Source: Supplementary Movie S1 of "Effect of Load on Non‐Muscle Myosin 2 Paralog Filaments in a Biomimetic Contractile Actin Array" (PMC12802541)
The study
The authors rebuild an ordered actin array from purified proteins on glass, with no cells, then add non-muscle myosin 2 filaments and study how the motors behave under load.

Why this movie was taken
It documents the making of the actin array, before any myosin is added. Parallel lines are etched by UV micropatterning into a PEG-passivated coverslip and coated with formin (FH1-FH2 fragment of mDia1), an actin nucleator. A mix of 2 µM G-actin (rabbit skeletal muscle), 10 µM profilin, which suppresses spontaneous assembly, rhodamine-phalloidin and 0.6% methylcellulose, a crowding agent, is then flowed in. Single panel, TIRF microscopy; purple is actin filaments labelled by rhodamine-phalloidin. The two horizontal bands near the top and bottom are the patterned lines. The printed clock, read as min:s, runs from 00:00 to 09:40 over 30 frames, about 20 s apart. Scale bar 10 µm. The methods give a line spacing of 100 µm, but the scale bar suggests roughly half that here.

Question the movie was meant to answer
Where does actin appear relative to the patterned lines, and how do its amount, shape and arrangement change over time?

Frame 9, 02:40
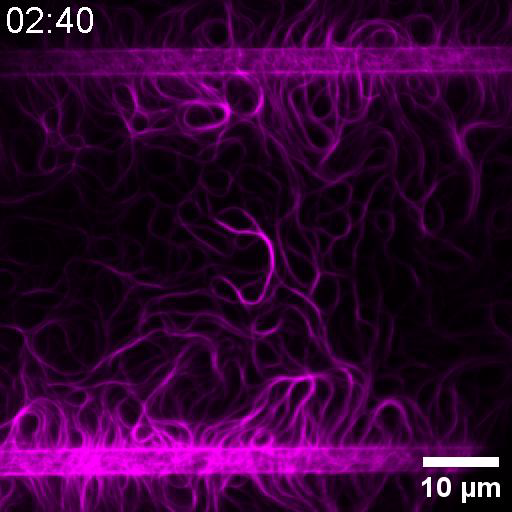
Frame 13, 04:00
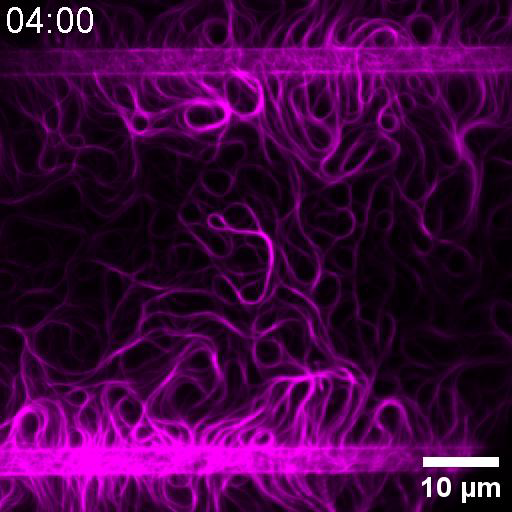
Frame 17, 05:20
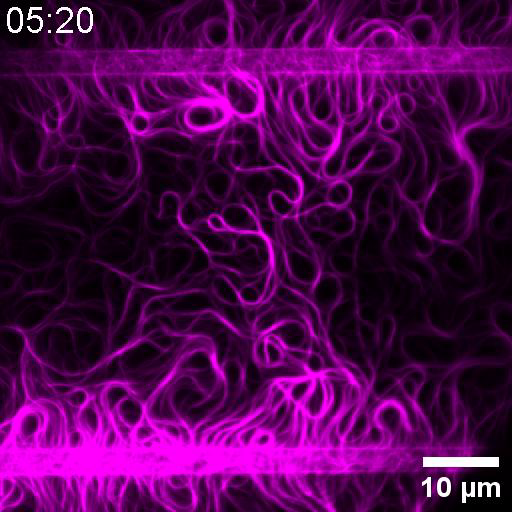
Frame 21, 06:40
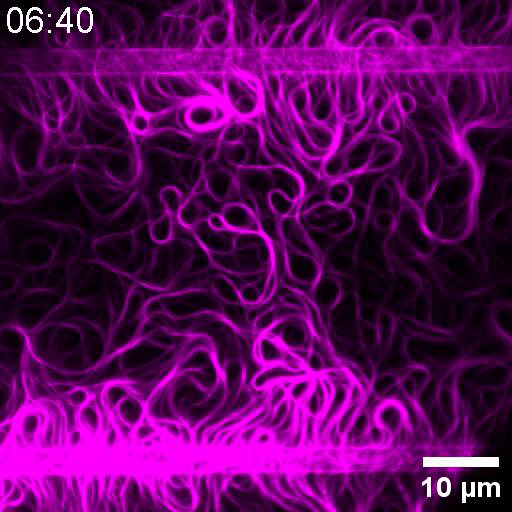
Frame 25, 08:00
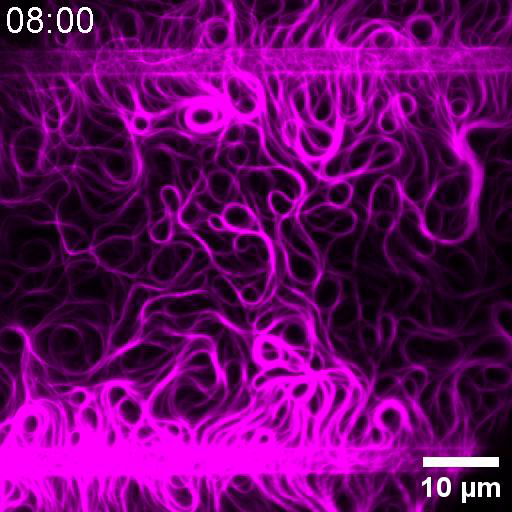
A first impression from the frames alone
A fixed junction issues several strand ends in turn and builds a rosette of loops. In the frames, a junction about 10 µm from the line stays nearly still while strand ends advance from it in different directions. One turns back toward the line (04:00-05:20), one goes into the neighbouring ring and coils (04:20-05:20), and one folds into a blunt hairpin on the gap side (05:20-06:00). The later ends are recaptured at the same junction, leaving petal-like loops. Inference: bundling may make the junction a die through which filaments pushed from many formin sites are extruded, so pushing is collected at one point and released as loops. The background does not describe such a node, and it would set local polarity before myosin is added.

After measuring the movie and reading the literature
Two actin ends leave one crossing and loop
While actin grows from a patterned line, two strand ends appear together beside one nearly still crossing of bundles, lengthen, curl and join neighbouring strands to make a cluster of loops, but the movie cannot show what feeds them or whether actin slides through the crossing.

What cannot be tested comes first. The movie has one frame per 20 s and no speckles, so it cannot show whether actin slides through the junction or which leg feeds it. The die proposed by the first reader is therefore undecided, and my evidence leans against it.

Formin holds barbed ends on the patterned lines, so strands should lengthen at their roots and their free ends should be pushed outward. About 9 µm above the lower line, bundles cross at a point that moves only about 0.7 µm from f12 to f20, with field drift at most 0.25 px per step. Two ends leave its right shoulder. End A hooks down at f13, turns back toward the line, crosses the stem and climbs to the left arm by f17. End B arches upward and coils in the neighbouring ring. They lengthen at means of 0.13 and 0.15 µm/s, plausible for profilin-assisted mDia1 (established knowledge).

The first account needs correcting. Both ends first appear at f13, not in turn. Both root 1.3-1.6 µm beside the main convergence. The blunt hairpin at f18-19 is real but may continue A or B, and 18.9 µm of new signal in one step is too much for tip growth alone.

One frame before the ends show, a bridge to the right-hand knee brightens by 30%; none of 1341 matched boxes did so at that step. I read this as a strand linking to the crossing and splaying there, at about 0.45. Against it, the bridge brightens along its length within a single step and then shifts sideways, so zippering is possible, and the legs below the knee do not brighten. Flat legs do not decide between feeders, since a sliding strand need not change their brightness.

The behaviour is not general. None of the 8 brightest other nodes issues ends, and the main junction ranks only 16 of 59 bright spots in relative new signal, its shoulder 8. Movies S2-S5 start after growth; S5 has a static fan junction and knot.

The paper already reports loops from overcrowding and bundling by methylcellulose, and Figures 1A and 1D show rings and fans, but it describes no node. Figure 2 and Supplementary Fig. 9 show finished arrays. Simulations of patterned actin treat buckling and rigidity. What remains new is one traced case: two ends leaving one crossing and being recaptured as loops. Its cause, and any effect on polarity, are untested.

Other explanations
1. Die fed by many formin sites (first reader). For: several legs converge and the node is still. Against: 0 of 8 other bright nodes issue ends; ends root beside the convergence and appear together; the main junction ranks 16 of 59 in relative new signal. Not excluded: feeding by sliding would leave leg brightness unchanged. Probability 0.15.
2. Strands landing, zippering or coming into the TIRF field. For: 31.6 µm appears in one step elsewhere at f14; the bridge brightens in one step and shifts sideways; hairpin step 18.9 µm. Against for A and B: tips advance over 4-5 frames. Probability 0.3 for the main event; about 0.5 that it contributes to the hairpin.
3. Unconnected strands merely overlapping at the node. For: A visibly crosses the stem. Against: shared shoulder and loops kept through f24. Probability 0.09.
4. Artefact. Drift and repeats excluded; compression blurs fine ends only. Probability 0.01.

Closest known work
Nearest: PMC12802541 (source, opened): same assay, states looping and methylcellulose bundling. Left as new: one traced case of two ends leaving a crossing together and being recaptured.
PMC4446331 (opened, passages): simulations of actin grown from patterns; without steric interaction filaments buckle and fail to extend, soft filaments buckle under small force. Same: patterned growth and buckling. Differs: no fixed node or recaptured loops in the passages read.
PMC6867828 (opened, passages): mDia1 and profilin-actin growth; mechanism and subunit length only.
PMC5969902 (opened, passages): mDia1 processivity; no node.
PMC2538570 (opened, passages): Arp2/3-fascin asters becoming stars; radial bundles from a branched core, not loops of line-anchored strands.
PMC2443286 and PMC8050101 (not opened, search abstracts only): methylcellulose bundling; actin rings in vesicles.

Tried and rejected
My first report took flat signal in the left legs as evidence for feeding from the right. Withdrawn: a sliding strand need not change leg brightness, and the right legs are flat too. It also compared the bridge only with unmatched boxes; a matched test is now added. Its search count was wrong: there were ten searches, none showing such a node; they match words in titles and abstracts only.
Drift, repeats and saturation do not explain the event. New-segment lengths mix sideways shift with growth, so they are upper limits. Tip lengths use hand-placed waypoints. A 3 µm disc ranking put the node at the 96th percentile, but 78th after dividing by brightness, and the finer ranking is weaker. Fill direction of the bridge: not resolved. Hairpin assignment: not resolved.

